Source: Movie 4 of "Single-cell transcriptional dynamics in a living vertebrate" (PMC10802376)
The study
The authors set up MS2-MCP labelling of nascent RNA in transgenic zebrafish, with light sheet microscopy and automated image analysis, to measure transcription of the segmentation clock gene her1 in single cells of living embryos.

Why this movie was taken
MS2 spots are too small and dim to see in renderings of the whole tissue, so computed values are displayed instead. The embryo carries a her1-MS2 reporter, MCP-mNeonGreen (binds nascent MS2 RNA) and h2b-mScarlet (nuclei). The single panel is a 3D rendering with nuclei in gray; nuclei are false-coloured by her1-MS2 spot intensity (colour bar 0.0 to 0.3, dark blue to yellow). The imaged region includes somites, presomitic mesoderm and tailbud, not labelled in the frames. Spots far from the anterior-posterior axis, or well anterior of the last formed somite, were excluded in analysis. Stacks were taken every 1 min at 28 °C, with about 10% of time points missing; the clock counts minutes from the start of acquisition, at about the 15-somite stage. Scale bar 100 µm. The movie opens with a title card.

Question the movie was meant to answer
Where and when is her1 transcribed across the tissue, and how does this change over time?

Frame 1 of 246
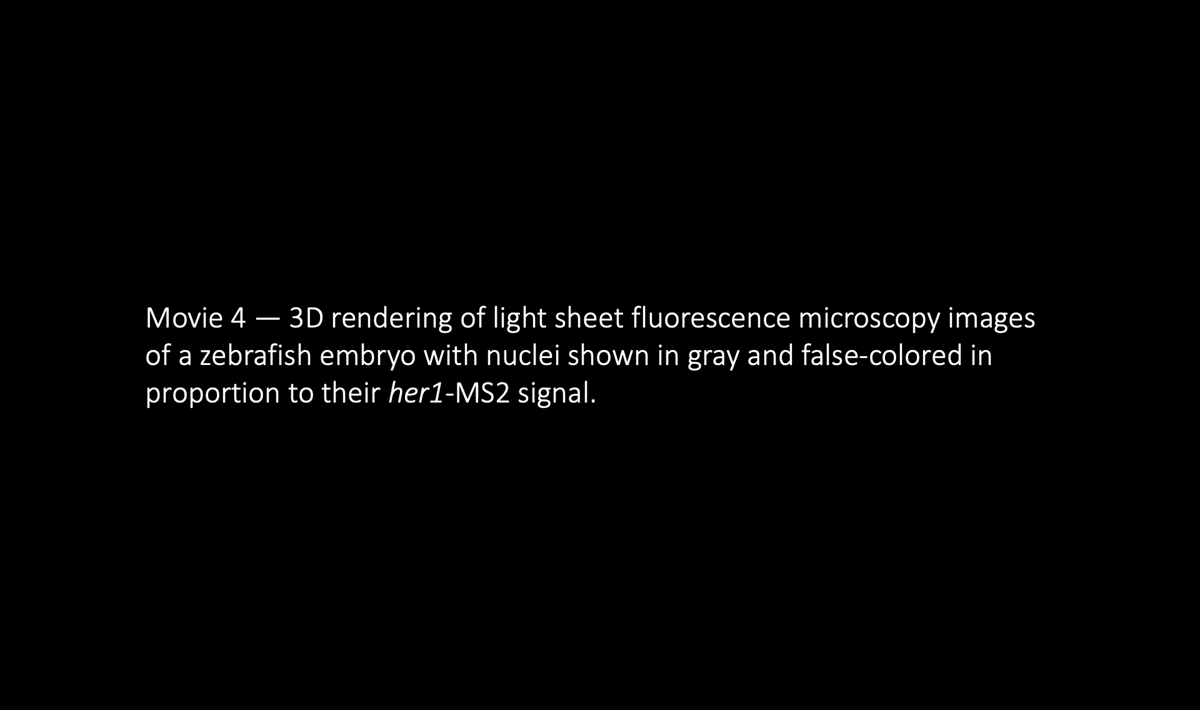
The zebrafish embryo builds its body segments from the presomitic mesoderm, two strips of unsegmented tissue that run forward from the tailbud and shed a new pair of somites from their anterior end about every 30 minutes at 28 °C. From earlier work, the timing comes from an oscillator in each cell: Her1 and Her7 proteins repress their own genes, and the delays of transcription, translation and decay turn that feedback into cycles. Delta-Notch signalling keeps neighbouring cells in step. Oscillations slow as cells are displaced anteriorly, so phase differences appear as waves that sweep from the tailbud and arrest where somites form.

This experiment probes the transcriptional step itself. MCP-mNeonGreen binds MS2 loops in nascent her1 reporter RNA, so a nucleus's spot intensity reports ongoing transcription, without the lag of mature mRNA or protein, while h2b-mScarlet marks the nuclei to which spots are assigned. If transcription drives the clock, active nuclei should form moving bands, with cell-to-cell variability inside them.

The embryo's state cannot be read yet: this frame is only a title card, confirming that nuclei will be coloured in proportion to her1-MS2 signal. Recording begins at about the 15-somite stage, when segmentation is well under way.

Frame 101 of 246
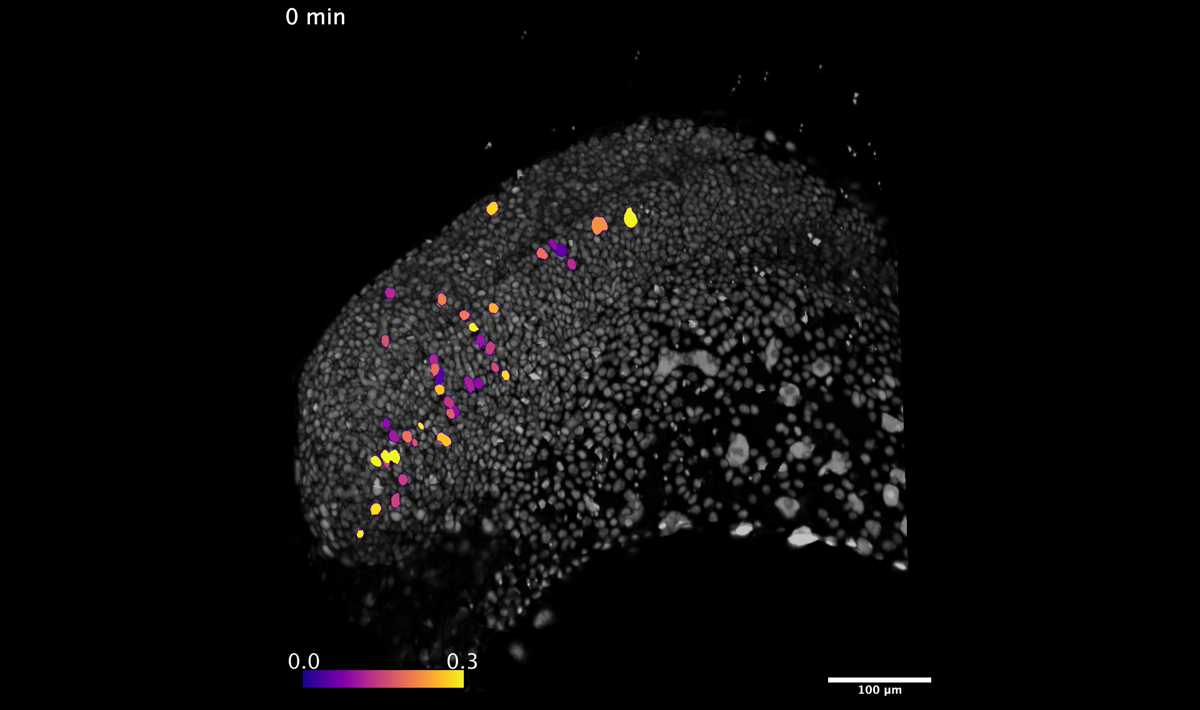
At the start of recording, her1 is being transcribed in only a few dozen nuclei, strung along the presomitic mesoderm from what is probably the tailbud end toward the somites. The thousands of surrounding nuclei have no assigned signal. Many belong to tissues outside the clock, but others are probably presomitic cells in the repressed part of their cycle, when Her proteins hold the gene off, or cells whose spots fall below detection.

The active cells already show spatial order: two short rows, each several nuclei long, cross the tissue, with a smaller group anterior to them and a looser cluster nearer the tailbud. This fits successive phases of the oscillation, though one time point cannot show whether these bands travel.

Within a row, adjacent nuclei range from near zero to the top of the scale. Delta-Notch coupling therefore does not make instantaneous output uniform; stochastic transcriptional bursting and small phase differences could both contribute.

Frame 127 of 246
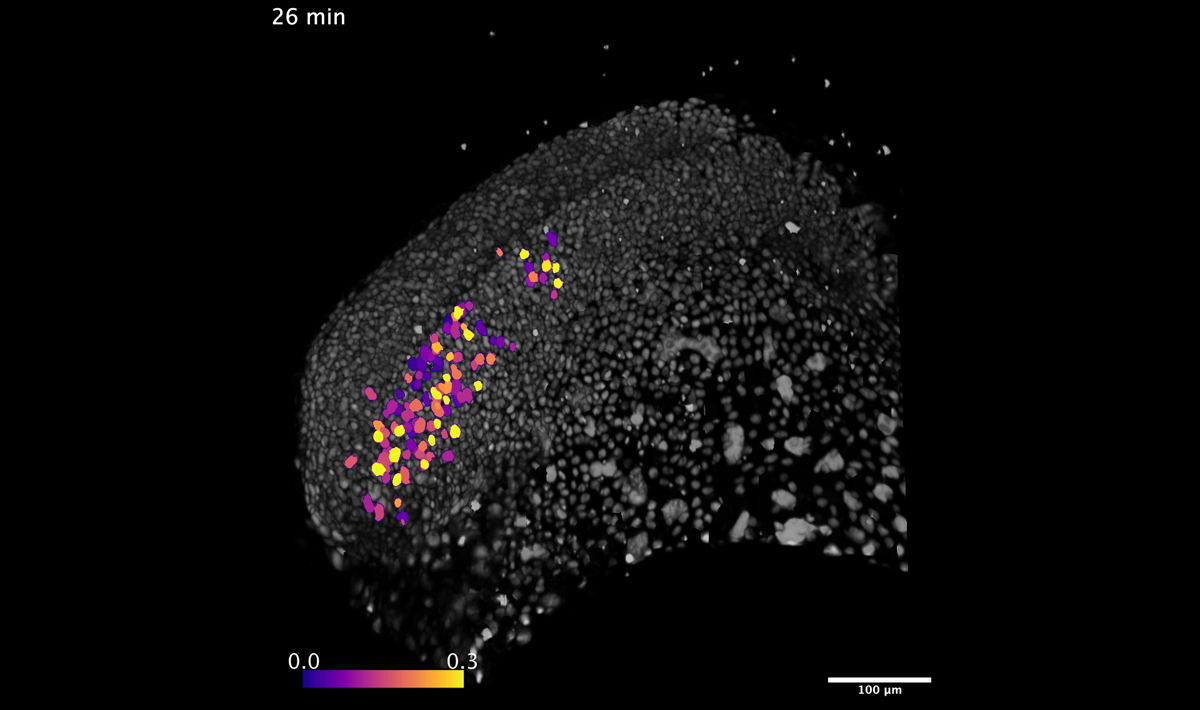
The clock has run through most of a cycle, and the active zone behaves as a travelling wave. In the first 9 minutes, her1 transcription shifts anteriorly by roughly 45 µm, several cell diameters, and gathers into a compact band while fewer posterior nuclei stay active. The surrounding nuclei move only a few micrometres, so the wave is probably successive cells switching on and off, not cells migrating. The band then advances at about half that speed, 40 µm in the next 17 minutes, and thins to about ten nuclei, fitting slower oscillation in anterior cells.

From about 13 minutes the posterior presomitic mesoderm begins its next round, and by 22 minutes it forms a dense domain of 80 or more active nuclei. Posterior repressors have probably decayed, freeing the promoter in many cells within minutes. By 26 minutes this domain extends forward behind the old band, supporting the earlier guess about which end is the tailbud.

Weak and strong nuclei remain mixed throughout, so the tissue's rise comes largely from more cells transcribing.

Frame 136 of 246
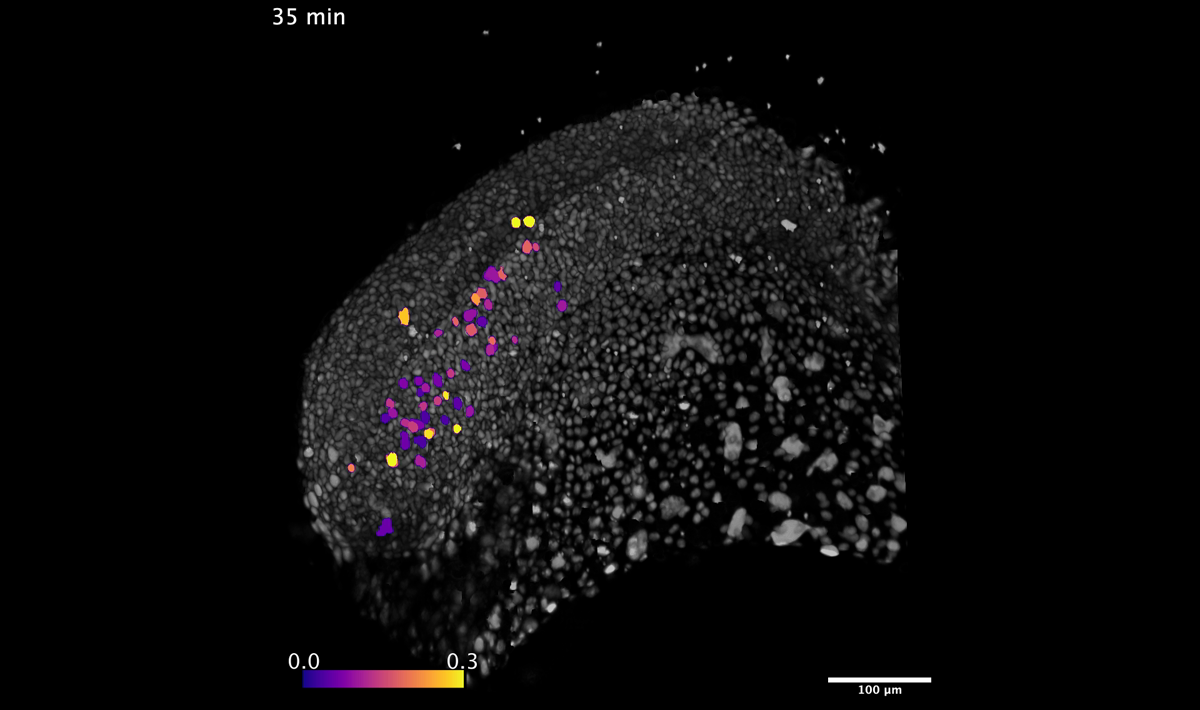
The presomitic mesoderm is now shutting her1 off from the posterior end while the wave front keeps moving forward. The posterior domain holds most of its active nuclei until about 29 minutes, then falls to a few dozen by 35. The surviving nuclei there are mostly weak, so this decline combines cells going silent with falling output in those still on. New Her1 and Her7 proteins, made from the transcripts of this round, have probably reached repressive levels and are blocking further initiation, and polymerases already on the gene finish and release their RNA.

Meanwhile the front advances about 40 to 50 µm, and a sparse anterior group begins to separate from the fading posterior one, as expected if anterior cells run later in phase.

The previous band shrinks from about a dozen nuclei to about six while moving forward only 10 to 15 µm, consistent with the wave arresting near where somites form. Its last members differ: two at the anterior tip are strong and stay on from 29 minutes, two just behind are intermediate and two at its side are weak. The strong pair lies directly on the band's path, so it is probably the last expression of that wave, though cells outside the cycle cannot be excluded.

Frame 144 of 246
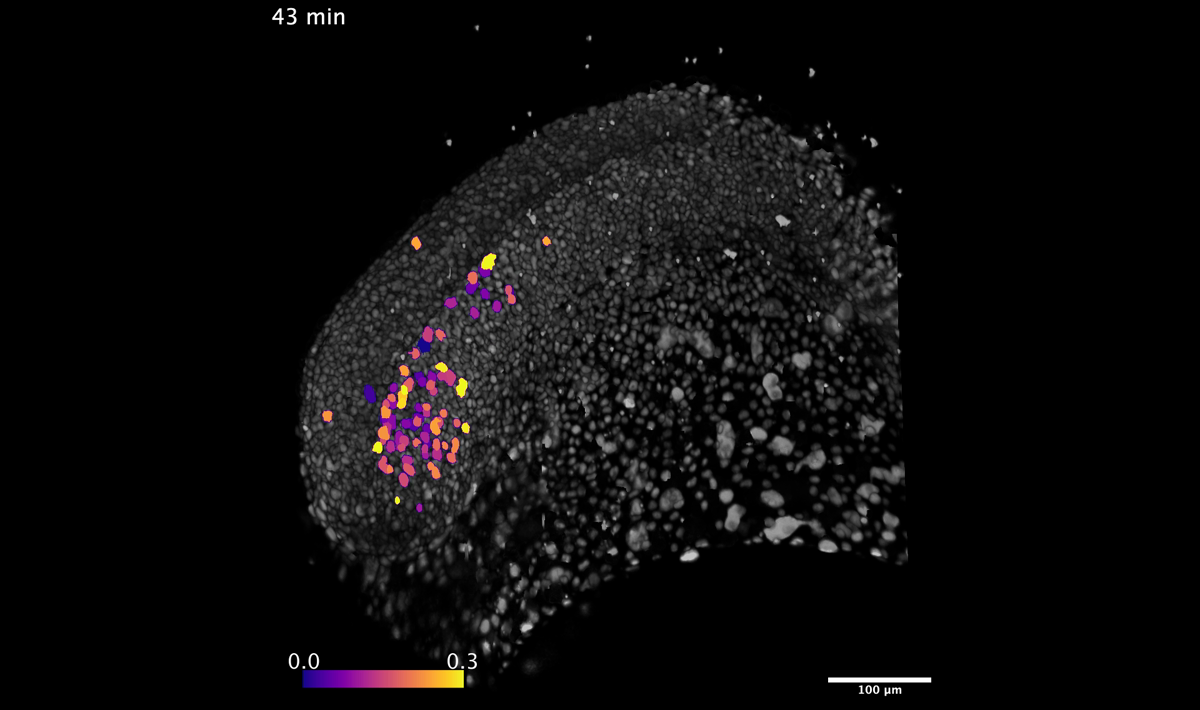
The posterior presomitic mesoderm has started another round of her1 transcription. After the 35-minute decline it stays low, with roughly 15 to 25 active nuclei at 39 to 40 minutes, then rises to about 45 by 42 minutes and 60 or more by 43. Output rises too: most nuclei were weak at 35 minutes, but many now give intermediate or strong signals. The last comparable rise began near 13 minutes, so this is an interval of roughly 28 minutes, close to the known period of segmentation. Her1 and Her7 have probably decayed enough to free the promoter in many neighbours almost together, and Delta-Notch coupling could help align them. The trough was never silent, suggesting residual phase differences or leaky repression.

The earlier wave has meanwhile condensed into a small anterior band, advancing only about 20 µm and leaving a sparse gap behind it. The oldest band and the two strong nuclei beside it have switched off, with one strong signal briefly back at 39 minutes. This favours those nuclei belonging to the cycle's final anterior expression.

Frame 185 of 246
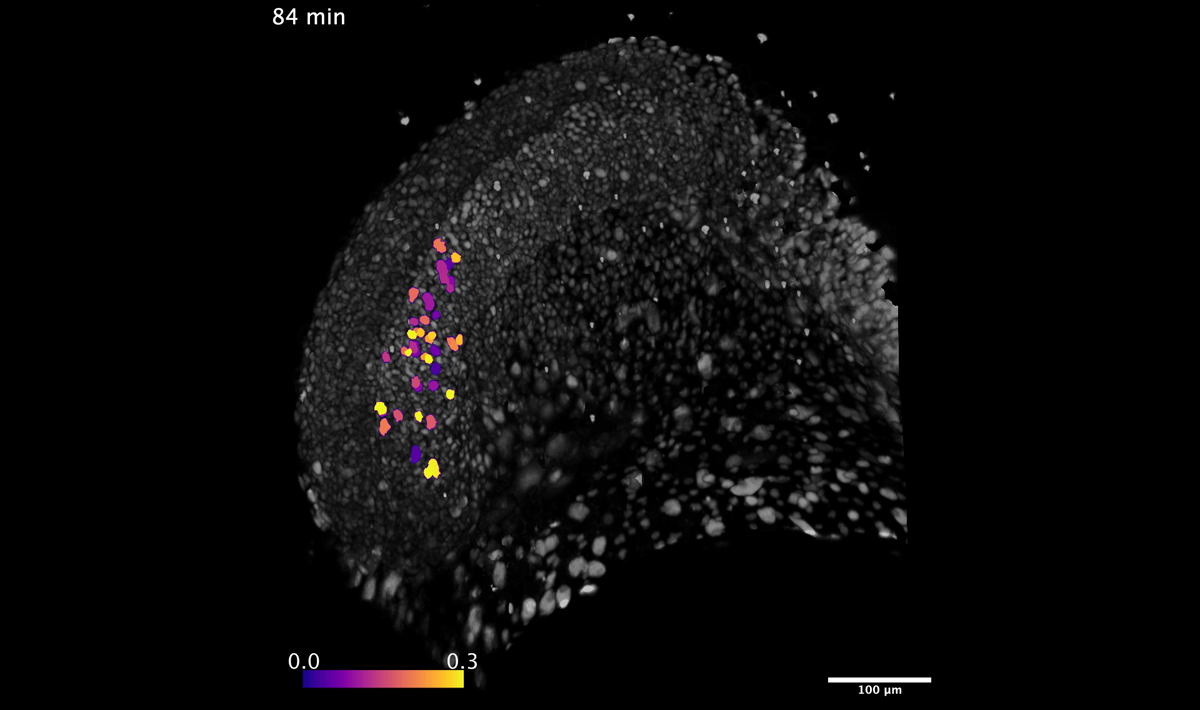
The presomitic mesoderm has completed another full her1 cycle and is shutting down again, so the clock keeps time over repeated rounds. The round that was rising at 43 minutes peaks near 47, with more than a hundred nuclei active across the tissue, the most so far. It spreads forward as the posterior switches off, leaving about 25 active nuclei by 64. Posterior cells switch back on near 68 but peak near 74 at about half the earlier number, roughly 45, with about 60 in the whole tissue. By 84 about 30 remain. The troughs are about 28 minutes apart and the posterior rises about 26.

The anterior band seen at 43 minutes moves on about 45 µm by 58, slows, and ends as a few strong nuclei around 64. The 47-minute round condenses behind it into the next small band by 71 to 74 minutes, which advances only about 20 µm more as it weakens. Anterior cells therefore probably transcribe strongly, or for longer, before arrest, as Her1 protein peaks also grow there in other work (PMC11643631).

Many nuclei still active at 84 minutes remain strong, unlike the weak survivors at 35. This decline therefore reflects mainly cells going silent, probably as Her repressors rebuild at slightly different times in each cell.

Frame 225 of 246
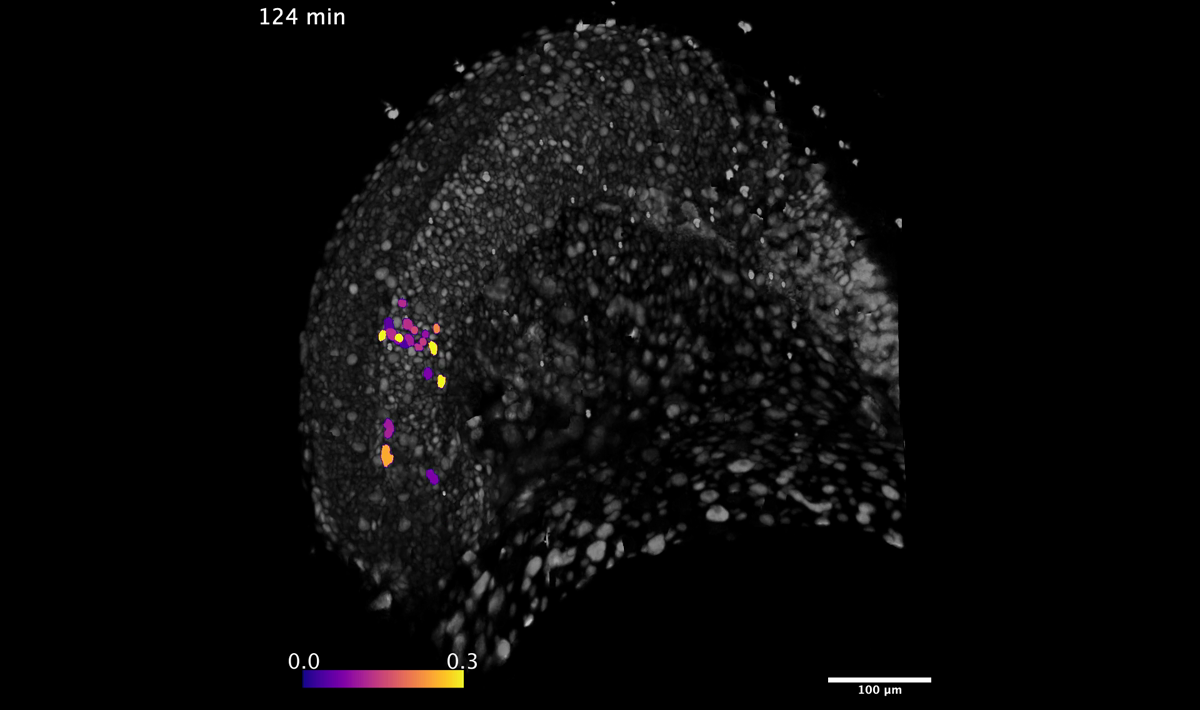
The presomitic mesoderm is still cycling, but each round now recruits far fewer cells. The posterior falls almost silent near 90 minutes, while the previous round draws together into a compact anterior band of 10 to 15 nuclei. Posterior cells switch her1 back on between about 96 and 101 minutes and peak near 102 with about 20 active, mostly weakly, compared with roughly 45 near 74. The interval is 28 to 30 minutes, perhaps slightly longer than before.

That round condenses into a compact band that advances 30 to 40 µm from 108 to 124 minutes, while the older anterior band fades to two nuclei, one still strong at 118. Slowing and arrest therefore persist. The active zone's anterior limit now lies some 50 µm more posterior, probably because somites have formed from its front and the presomitic mesoderm is shortening, which in other work proceeds at about 58 µm per hour at 27 °C (PMC8821593).

A smaller tissue could partly explain the lower count. Some nuclei still reach the top of the scale, so uniform dimming is unlikely, but bleaching could hide weaker spots. Three posterior nuclei at 124 may begin the next round, though similar scattered nuclei at 118 were gone by 121.

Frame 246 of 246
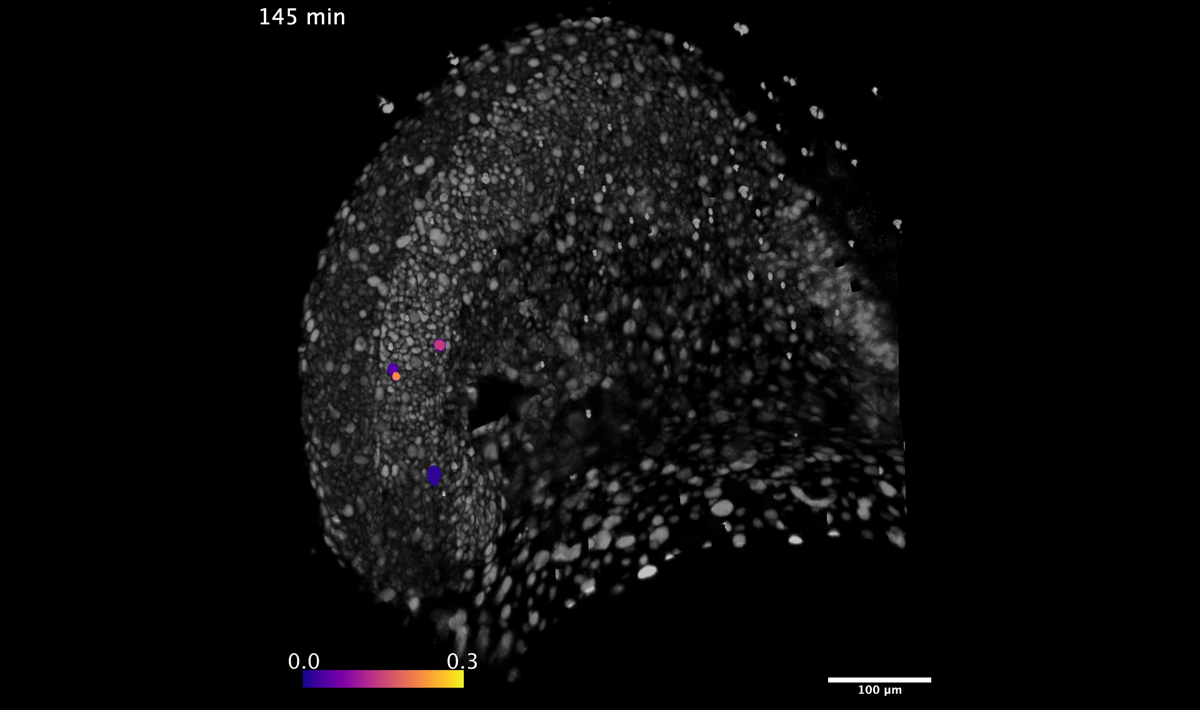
The anterior presomitic cells finish their last burst of her1 transcription, and the round behind them barely recruits anyone. The band advances only about 15 µm in 10 minutes as it falls from about 13 nuclei to five or six at 134 to 135 minutes, with several of the survivors strong. These last nuclei then all lose their signal within a single minute. The earlier thinning fits cells going off one by one, but such a joint loss does not, and may partly be a lapse in spot detection or tracking.

Posterior transcription comes back when the cycle predicts, with about seven nuclei at 129 to 130 minutes, one of them briefly at the top of the scale, and only three to six through 138. The foremost signals then lie some 40 µm farther forward by 145 minutes, which may be a sparse wave, though four nuclei cannot establish one.

Zebrafish normally go on to form 30 or more somites, so the clock should not be stopping at this age. Bleached MCP-mNeonGreen pushing spots below detection is one possible cause, since posterior nuclei rarely reach the top of the scale now. It is not uniform, because the anterior band stayed strong until it vanished. Light damage, lost synchrony or truly weaker transcription remain possible.

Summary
Presomitic cells run a clock in which, from earlier work, Her1 and Her7 repress their own genes and Delta-Notch signalling aligns neighbours. This movie shows the transcriptional step repeating. Posterior cells switch her1 on from about 13 minutes, holding 80 or more active nuclei from 20 to 29, then fall to a few dozen by 35. Further rounds start near 41, 68 and 96 to 101 minutes, with a sparse one near 129, so the cycle is roughly 26 to 28 minutes, perhaps slightly longer late on.

Each major round spreads anteriorly, condenses into a small band, slows and goes out, while nuclei shift much less than the wave. The wave is thus probably a sequence of cells switching on and off, as expected if anterior cells oscillate later and more slowly. The active zone also retreats toward the tailbud, consistent with somites forming from its front.

Recruitment across the tissue peaks near 47 minutes with more than a hundred nuclei. The next rounds reach only about 60 near 74 and 30 near 102, and four nuclei remain at 145. Bleaching may explain part of this loss.

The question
The movie answers the question clearly for the first 85 minutes or so, and with fewer cells until about 135. Presomitic cells transcribe her1 in repeated waves that begin in the posterior presomitic mesoderm and end as a narrow anterior band. Frame 127 (26 minutes) shows a broad posterior domain behind an older band; frame 144 (43 minutes) shows the next posterior round behind the advancing one; frame 185 (84 minutes) shows a later decline. The kymograph supports recurring pulses at one fixed site. The round begun near 98 minutes is sparse but still forms a band that travels and slows (frame 225); the last one (frame 246) has too few nuclei to define a wave. Somite boundaries are unmarked, so the exact arrest position is inferred, and Her proteins are not seen.

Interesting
1. Neighbouring nuclei in one phase range from weak to saturated (26 and 43 minutes). Coupling may align when cells transcribe while bursting keeps output noisy; earlier modelling points to random repressor release from her1/7 as a noise source that Notch counteracts (PMC4654481). The variability is clear; its cause is not. Two-colour MS2/PP7 tagging of the two her1 alleles would separate noise within a cell from phase differences between cells.

2. The first two anterior bands end with unusually strong nuclei: about half of the signals are at the top of the scale at 28 to 37 and 54 to 64 minutes, against about a fifth in the posterior rounds. Later bands show this less, and the one fading at 96 to 110 minutes was mostly weak. Her1 protein peaks also rise as cells approach arrest (PMC11643631), and Ripply-driven loss of Tbx6 stops her1 there (PMC10102234). Few nuclei are involved, so I am moderately sure. Tracked single-cell traces aligned to somite formation, with Ripply perturbed, would test whether the stop is abrupt.

3. Recruitment falls with each round after 47 minutes, although the rhythm persists to at least 102. Posterior output also drops: about 20% of signals saturate in the early rounds, 8% near 102 and almost none after 128. Yet the last anterior band stayed strong until it vanished within one minute at 135 to 136, possibly a detection lapse. Bleaching, a shrinking presomitic mesoderm, phototoxicity, lost synchrony and weaker transcription all remain possible. Starting acquisition later in sibling embryos, or lowering light dose, should restore full bands if imaging is responsible; her1 in situ staining of imaged embryos would check actual expression.

